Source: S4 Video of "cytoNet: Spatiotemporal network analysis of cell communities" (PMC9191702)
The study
The authors present cytoNet, a tool that turns microscope images into networks of neighbouring cells. In one case study they film human neural progenitor cells (ReNCell VM) on laminin, after growth factors are withdrawn to induce differentiation, and examine cell-cycle state in neighbouring cells.

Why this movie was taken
It is the graph-overlay version of the culture captioned "dense" ("medium-density" in the text); a sparser culture was also filmed. The fields shown have large empty areas, so the density label is taken from the caption and file order. Cells carry FUCCI reporters (Cdt1-mCherry, Geminin-Venus) and H2B-Cerulean, which marks all nuclei. Single panel: grey phase contrast with computed nuclear outlines. Magenta, mCherry-positive (G1); green, Venus-positive (S/G2/M); blue, neither (called quiescent). Yellow lines join nuclei whose centres are closer than a size-based threshold (three times their mean diameter). 20X objective, one image every 10 min for about 57.5 h; clock at top right, first frame 0:10 hrs. No scale bar.

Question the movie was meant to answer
How are cell-cycle states distributed among neighbouring cells over time in this culture?

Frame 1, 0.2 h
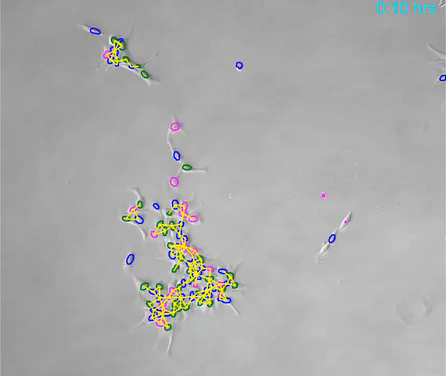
These are human neural progenitors, ReNCell VM, adhering to laminin and kept cycling by growth factors. With those factors withdrawn, such cells are expected to leave the cycle over days and begin making neurons and glia. The FUCCI reporters follow regulated destruction: Cdt1-mCherry builds up in G1 and is degraded as S phase begins, while Geminin-Venus accumulates through S/G2/M and is destroyed around mitotic exit. Nuclei with neither are called quiescent here, but some could be newly divided cells in early G1. The experiment asks whether neighbours, which could influence one another through contact or local signals, share cell-cycle states.

At the start the population is still proliferative and unsynchronised. Many nuclei carry Geminin, fewer carry Cdt1 and many carry neither, all intermingled within the large branching colony, with no obvious single-state territory, although crowded links obscure its core. Cells at the colony margins send processes onto open laminin, so the culture is locally crowded but globally sparse. Most isolated cells lack both reporters, too few to show that isolation matters. The links mark proximity, not junctions: the loose chain above the colony has cells that seem to touch through thin processes yet are unlinked.

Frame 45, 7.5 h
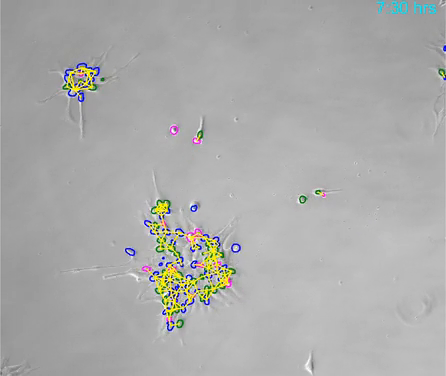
The progenitors are rearranging by migration and adhesion faster than the cell cycle could remodel the colony. The upper cluster packs into a knot by about 3.3 h, extends an arm by 5 h, then closes into a round, rosette-like ring with radiating processes; probably cell-cell adhesion and cortical contraction trade with its grip on laminin. Satellite cells rejoin the large colony, whose strands close into a loop by about 5 to 6 h, while marginal cells send long processes outward. Neighbourhoods are therefore short-lived, leaving limited time for contacts to align states.

Most nuclei in the compact cluster now lack both reporters, which could mean cell-cycle exit or recent division into early G1. The large colony still mixes all states, with a small Geminin-rich group at its upper tip, perhaps relatives or chance. A spread Geminin-positive cell above the colony keeps its label through several hours with few neighbours, so isolation does not promptly end S/G2. The topmost Cdt1-positive chain cell has rounded and lost its processes; with Cdt1 present, detachment or stress is likelier than mitosis. One right-hand link joins a cell to a stationary Cdt1-labelled speck, probably debris.

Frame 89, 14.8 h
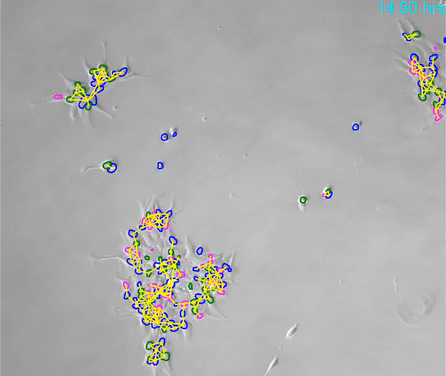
The progenitors keep remodelling reversibly, so neither adhesion nor traction wins for long. The upper knot stretches, parts into two groups by about 11 h, reunites, then spreads into two linked lobes. The large colony opens and re-closes gaps, and by 14.8 h a small mixed-state group has left its lower end, while another mixed colony has crept in at the right edge.

Several upper-cluster cells now carry Geminin, so widespread exit there is unlikely; probably many "neither" cells were in early G1 and have since entered S phase, though mixing prevents tracing individuals. Detectable Cdt1-positive nuclei also rise, from about 10 to more than 20 across the field. The colony's tip, earlier Geminin-rich, now mixes Cdt1 and unlabelled nuclei, through division or exchange of cells. No single-state territory persists.

The rounded Cdt1 cell stays put and loses its Cdt1 signal within about an hour, near 8 to 9 h, without gaining Geminin, which fits death better than S-phase entry. Such motionless bodies are still outlined as unlabelled nuclei, so some "quiescent" calls are probably dead cells. Several migrating cells have no outlined nucleus, so the network misses some potential neighbours.

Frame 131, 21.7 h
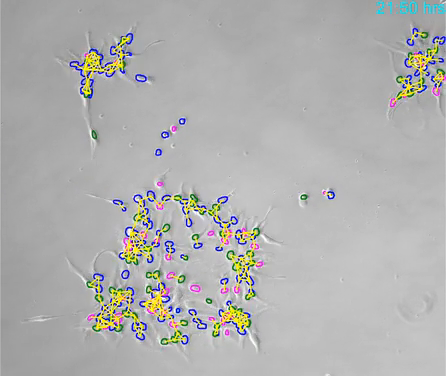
The progenitors in the large colony now disperse: the detached lower group rejoins by about 17 h, then, from about 18 h, cells move outward and the crowded core opens into a broad ring of clumps and chains around thinly spread cells. Marginal traction on laminin is probably outpulling cell-cell adhesion. Cdt1, Geminin and unlabelled nuclei remain intermingled in both rim and interior, so thinning the neighbourhoods has not visibly sorted states.

The small satellite group shows a division: its Geminin-positive cell rounds up by about 16.2 h, splits into two fading nuclei near 16.7 h and has no Geminin by 17 h, leaving three unlabelled nuclei by 18 h with its unlabelled companion. Geminin is lost around mitotic exit as expected, so some "neither" cells are newborn early-G1 cells.

A second cell probably passes from G1 into S phase on its own. It crawls out of the upper cluster carrying Cdt1, the label fades by about 16.5 h, and faint Geminin appears from about 17 h and persists while it migrates. Leaving close neighbours therefore need not block S-phase entry.

The body that lost Cdt1 has not regained a clear signal, although its label flickers, so death remains the likelier reading.

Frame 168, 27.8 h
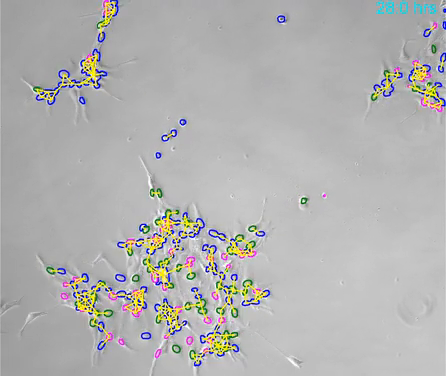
The progenitors now turn the large colony's ring into a network. Cells hold an open-centred ring until about 25 h, then clumps and chains advance inward, and by 28 h small clusters joined by strands occupy much of the former gap. Local adhesion probably gathers cells into clumps while traction on laminin keeps moving them. The left-hand group largely parts by 27 h, then rejoins. The upper cluster compacts, then stretches into a chain, and its departed Geminin cell is back beside it by about 24 h, so leaving was only an excursion.

All three states stay mixed in the large colony. Detectable Geminin-positive nuclei reach about 65 to 70 across the field near 24 to 26 h, the most so far, against under 30 with Cdt1, so many cells are still cycling. Bright rounded cells in its left rim around 22 to 23 h could be mitotic, but I cannot trace daughters.

The stationary rounded body on bare laminin is called Geminin, Cdt1, then Geminin within two hours, while its faint Geminin signal hardly changes. The flips are labelling errors, and a body that neither moves nor divides says little about cycling in isolation.

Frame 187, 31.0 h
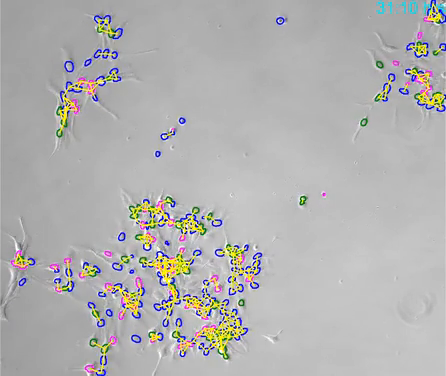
The progenitors' network inside the large colony was transient: cells re-form a loop, then break it. The two Geminin-positive cells at the upper tip draw back in by about 29 h, cells align in a dense column and an arching chain, and a ring closes around its right half by 30.5 h. By 31 h it has split into separate clumps. Opposing adhesion and traction probably keep the strands under tension, so they break as readily as they form, and all three states remain mixed along chains and clumps.

Cells from the left-hand group spread outward, and some meet the long-processed cells at the left edge, forming a small knot by 30.5 h. Its outlined nuclei are mostly Cdt1-positive, but two nuclei in and beside it carry brighter Geminin and one of these is not outlined, so the knot is mixed. The upper cluster breaks into several groups.

Beside the right-hand colony, a Geminin-positive cell moves away, trailing processes. Unlike the stationary body, this spread cell is credible evidence that S/G2 can continue without close neighbours, at least briefly.

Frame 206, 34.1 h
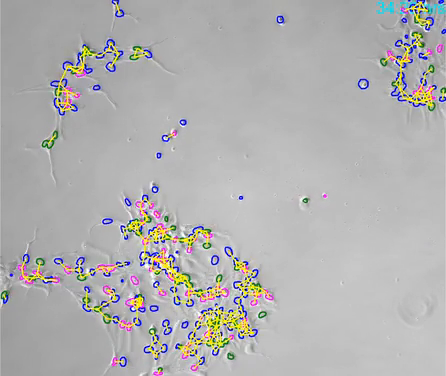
The progenitors in the large colony now gather into a diagonal cord, so local clumping reverses the break-up seen at 31 h. Cells in its central column pack closer and shift toward the lower-right cluster by about 33 h. The cord separates from the upper band near 32.6 h and is linked to it again by 34.1 h, while cells at the upper tip fan outward onto laminin. Probably cells pull on neighbours and elongated processes while those at the margin crawl. Cord and rim still mix all three states.

The upper cluster parts, then reconnects as an arch by about 33.6 h. Geminin-positive neighbours lead its lower end outward; they could be relatives, or simply cells that happen to match. New cells join the left-edge knot, where weakly Cdt1-positive nuclei sit beside brighter Geminin ones.

The Geminin-positive cell that left the right-hand colony apparently rejoins within an hour, so its brief time apart says little about isolation. A round, reporter-negative body crossing bare laminin there moves fast enough to be floating, not migrating.

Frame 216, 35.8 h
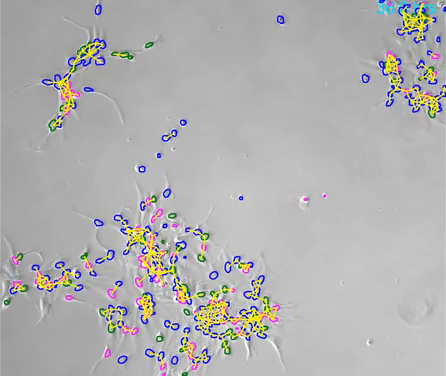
The progenitors in the large colony now regroup around new focal points. By about 35 h, cells of the right rim gather into a dense knot, breaking the upper part of that rim into small groups. The cord's lower end is drawn into a second knot, and the two are linked again by 35.8 h. The upper band meanwhile condenses with the rest of the cord into a column, leaving its right arm as a separate short chain. Adhesion and contraction probably gather cells locally while stretching and breaking the bridges between clumps. Both knots and the column still mix all three states.

The left-edge knot loosens by 35.8 h into groups that remain mixed, so contact there lasted only about five hours and produced no G1 territory. In the upper cluster, the Geminin-positive cells at the lower end are drawn back by about 35.3 h, while those at the opposite end spread outward. Small bright bodies in the large colony's upper interior may be dying cells; some are counted as nuclei.

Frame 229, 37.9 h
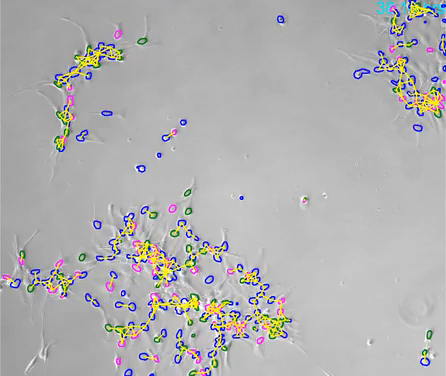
The progenitors in the large colony keep shifting between knots and chains, so the new focal points I described were brief. The left-hand of the two knots opens into a hollow ring within about 20 minutes, then an arch by 36.5 h. Its cells join a chain, pack into a dense knot again near 37.6 h, and string out by 37.9 h. The column repeatedly pinches and reconnects, while scattered right-rim cells re-form a chain by 37.6 h. Probably adhesion gathers cells faster than it stabilises contacts, and crawling then pulls them apart.

All three states stay mixed. Geminin-positive cells fan out from the upper tip, but a Cdt1-positive cell lies among them. The upper cluster breaks up and reconnects as an arch; most of its outward-spreading Geminin-positive cells return by about 36.1 h, though the outermost stays apart.

Two Geminin-positive nuclei and an unlabelled one appear near the lower right edge by 37.9 h, probably immigrants. The isolated rounded body on bare laminin still flips between labels, so its state is unreliable.

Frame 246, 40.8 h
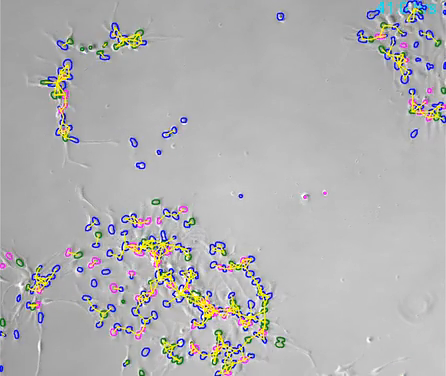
The progenitors keep exchanging one set of bridges for another, so neighbourhoods turn over within an hour or two. In the large colony, the dense column stays compact until about 39.8 h. A chain then joins it to the right rim by 40.3 h, but this is broken by 40.8 h, when the column has spread into a band with a stem running into the diagonal cord. Cells at the Geminin-rich lower-right corner string out along the rim. Probably tension moves along strands as cells pull and let go; all three states remain mixed.

The left-hand group draws away from the colony into a star-like knot. The upper cluster splits near its bend, and its Geminin-positive outlier rejoins by 39.8 h. Small Geminin-positive outlines strung through the gap at 40.8 h lie on nucleus-sized Geminin signals, so thin cells bridging the split are likelier than fragments of a dying cell.

The two Geminin-positive immigrants proved to be passers-by: they keep their label for two to three hours while crawling, mostly apart, toward and out of the field's lower edge, better evidence that S/G2 persists in sparse company.

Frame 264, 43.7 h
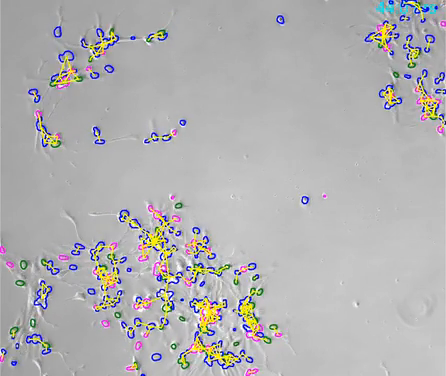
The progenitors in the large colony now trade long bridges for separate clumps. The diagonal cord keeps feeding cells into its lower part until about 41.8 h, while the upper band drops a stem toward it. Those connections then fail, and by 43.3 to 43.7 h the cord's cells form a tight central knot, apart from the lower cluster and a column on the right rim. Scattered cells on the colony's left side also gather into a knot. Adhesion and contraction are probably acting around several local centres, thinning the strands between them. The clumps still mix all three states, but detectable Cdt1-positive nuclei, about 50 to 55 across the field, now nearly equal Geminin-positive ones.

The left-hand star draws out into a chain by about 42.3 h, following long processes, then breaks into small groups. Cells bridging the upper cluster's gap regroup by about 41.3 h, before the cluster fragments again. Below it, two reporter-negative cells, one of which had sat rounded since about 34.5 h, spread, come together and stay unlabelled while moving. That fits quiescence or a long early G1, and shows that rounding alone need not mean death.

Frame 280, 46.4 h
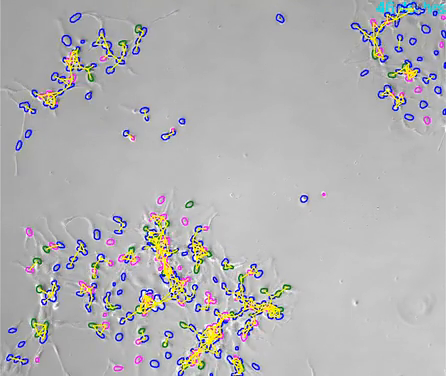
The progenitors in the large colony now reverse the separation into clumps that I described, joining up along two long strands. The upper band first curves into a U by about 44.2 to 44.6 h. Its cells then straighten into a column running from the upper tip toward the clump at the colony's centre-left by 45.6 h. Meanwhile the tight central knot loosens, is linked to the lower cluster and right rim from about 45.1 h, and becomes part of a diagonal chain by 46.4 h. Cells probably pull along shared processes while crawling, so the same contacts can merge clumps or part them. Both strands mix all three states, and Cdt1- and Geminin-positive cells both lead at the tip.

The balance of states now shifts: detectable Cdt1-positive nuclei overtake Geminin-positive ones across the field, about 55 against 50 near 46 h, as Geminin leaves its long plateau near 60. More cells are probably waiting in G1 or leaving the cycle.

The fragmented upper cluster also rejoins as the left chain draws up toward it. In the right-hand colony, cells spread out singly behind a marginal arc. Most of these lack both reporters, a local bias worth watching but not proof of quiescence.

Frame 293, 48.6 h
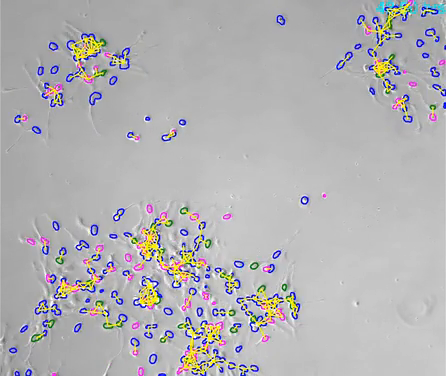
The progenitors in the large colony now give up the long strands they had just built and contract around separate centres. The column's link to the centre-left clump is lost by about 47.1 h. That clump then packs into a tight, isolated aggregate, while the column's upper part condenses into a knot and its lower part spreads rightward, still bridged to it. The diagonal chain also parts into lower and right-rim clusters. Probably adhesion and contraction within each clump outpull its bridges. On the left, scattered groups do the opposite, joining into a chain by 47.6 to 48.2 h before it breaks again. Knots and chains still mix all three states.

In the upper cluster, cells loosely linked until 48.2 h form a compact, largely reporter-negative knot by 48.6 h. A reporter-negative cell below crawls toward it, trailing a long process, and stays unlabelled.

In the right-hand colony, the marginal arc gathers partly into a mixed knot. Most singly spread cells remain unlabelled, but one Geminin-positive cell among them argues against uniform exit.

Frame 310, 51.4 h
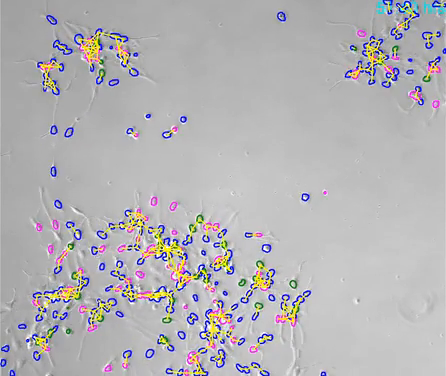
The progenitors in the large colony now undo the contraction I described and rebuild bridges. The isolated centre-left aggregate loosens from about 49.5 h, becomes a small arch by 50.4 h and is drawn out into a sideways chain by 51.4 h. The upper knot also spreads by 50.4 h, as its cells merge with those beside it into a band across the colony. The right-rim cluster meanwhile separates into two groups. Probably the clumps never mature into stable adhesions, so crawling and shared processes soon pull them open. Chains and clumps still mix all three states. Two Cdt1-positive cells remain ahead of the upper tip while a nearby Geminin-positive cell falls back.

The reporter-negative cell that approached the upper cluster pairs with a companion and turns back along long processes by 49.0 h. By 51.4 h three unlabelled cells lie between that cluster and the large colony, so cells may be passing between communities.

The right-hand colony's marginal knot splays into a star, still mostly unlabelled but with Cdt1- and Geminin-positive members.

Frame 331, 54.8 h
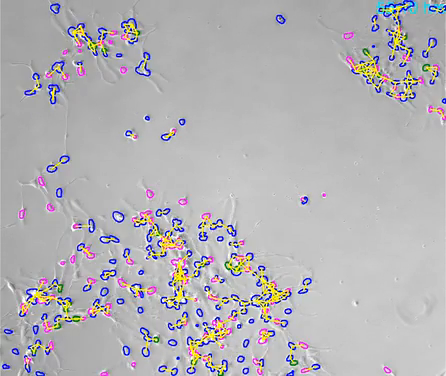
The progenitors in the large colony again build a long bridge and lose it. By 52.5 h cells form a nearly continuous chain from the left group to the central knot. The upper knot joins that by 53.2 h, but by 54.2 to 54.8 h the chain has broken into small groups. Cells on the right meanwhile gather into a dense rim chain. Adhesion and crawling probably still alternate in dominance.

A lone Geminin-positive cell below the centre divides: its single nucleus becomes two small, fading Geminin nuclei side by side at 53.2 h, and the label is gone 10 minutes later, as expected if Geminin is destroyed around mitotic exit. Across the field, detectable Geminin-positive nuclei have fallen from about 60 near 42 h to about 30, while Cdt1-positive ones now exceed 70. Cells completing S/G2 and dividing without equal S-phase entry would explain this.

Unlabelled cells between the communities reach Cdt1-positive cells advancing from the colony's left margin, strengthening the case for contact between them. The two Cdt1 cells ahead of the tip keep their label, consistent with sustained G1.

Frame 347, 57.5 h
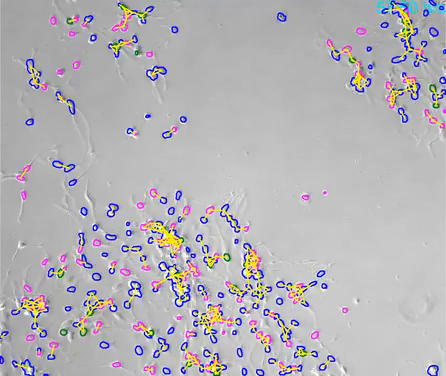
The progenitors in the large colony end as they have behaved throughout, gathering and parting within hours. Cells of the upper knot and central column merge into one dense cord by about 55.7 h, which has parted into two clumps by 57.5 h. The right rim chain likewise breaks into a compact knot and smaller groups. On the left, cells largely spread singly while one mixed knot, loosened at 57 h, tightens again.

The contact I described between communities loosens: two Cdt1-positive cells draw together and leave the unlabelled pair. Other cells still span much of the gap with long processes, some without outlined nuclei.

About 30 Geminin-positive nuclei remain detectable, close to the starting number but now a small, scattered minority of a much larger population, while Cdt1-positive nuclei have risen about fivefold to some 80 and shine brighter. That probably reflects fewer cells entering S phase after growth-factor withdrawal; in these cells Ki67 falls more than tenfold within three days (PMC6380223). In mouse immune cells strong Cdt1 reporter marks G0 rather than cycling G1 (PMC3774768), so the bright Cdt1 nuclei may include the truly quiescent ones. The states are still intermingled: Cdt1 and Geminin nuclei sit beside their own kind no more often than shuffled labels would.

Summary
Human neural progenitors on laminin balance cell-cell adhesion against crawling, probably with contraction through shared processes, while FUCCI reporters follow Cdt1 and Geminin turnover. At 0.2 h the cells formed a compact branching colony and smaller groups, with about 35 detectable Geminin-positive and 16 Cdt1-positive nuclei. The large colony opened and closed gaps to 15 h, spread into a ring from about 18 h, then became knots and chains by 28 h. From 31 to 57 h these bridges formed and broke within hours, so neighbours changed faster than a typical cycle. The colony also came to hold more nuclei over a wider area, through division, immigration or both. Divisions near 16.7 h and 53 h left unlabelled nuclei as Geminin disappeared, so "neither" includes some early-G1 cells, when FUCCI is dim in other human progenitors too (PMC9548376); it also includes a few motionless, probably dead bodies. Geminin-positive nuclei peaked at about 65 to 70 near 25 h and fell to about 30, while Cdt1-positive ones overtook them near 45 h and reached about 80. Reduced S-phase entry after growth-factor withdrawal is the likely cause, matching the loss of Ki67 within three days in this line (PMC6380223), but differentiation itself was not shown.

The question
The movie answers in large part. Cell-cycle states were intermingled throughout: knots, chains and margins of the large colony combined Cdt1-positive, Geminin-positive and unlabelled nuclei at 0.2, 27.8, 37.9 and 46.4 h. The mixture shifted from Geminin-rich to Cdt1-rich across the culture, not in patches. Tested every 2.5 h in the large colony, Cdt1 and Geminin nuclei showed no clear like-with-like excess over shuffled labels, either among close neighbours or over longer distances, whereas artificially sorted labels were readily detected. Local biases, such as the mostly unlabelled spread cells in the right-hand colony (46-49 h), were small. Weak coordination cannot be excluded: unlabelled cells were not tested, and crowding, missed nuclei and flipping labels limit the reading.

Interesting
1. Neighbourhoods turn over within hours; between 35.8 and 37.9 h one knot opened, re-formed and strung out. Immature adhesions may limit how long neighbours can signal. The turnover is clear, its mechanism a guess. Test by tracking nuclei and contact lifetimes while blocking N-cadherin or myosin II.

2. Cells outside groups can continue the cycle: one that left the upper cluster lost Cdt1 and gained faint Geminin between about 15 and 18 h, and two Geminin-positive cells crawled for two to three hours near the lower edge from 37.9 h. I am fairly confident, but the cells are few and the first was dim. Test by comparing tracked S-phase entry and speed across densities.

3. Cdt1-positive nuclei rose about fivefold and brightened. Strong Cdt1 reporter marks G0 in mouse immune cells (PMC3774768), so here the bright Cdt1 cells, rather than the "neither" class, may be the ones leaving the cycle. The rise is clear, its meaning a guess. Test with end-point Ki67, p27, βIII-tubulin and GFAP staining of tracked cells.

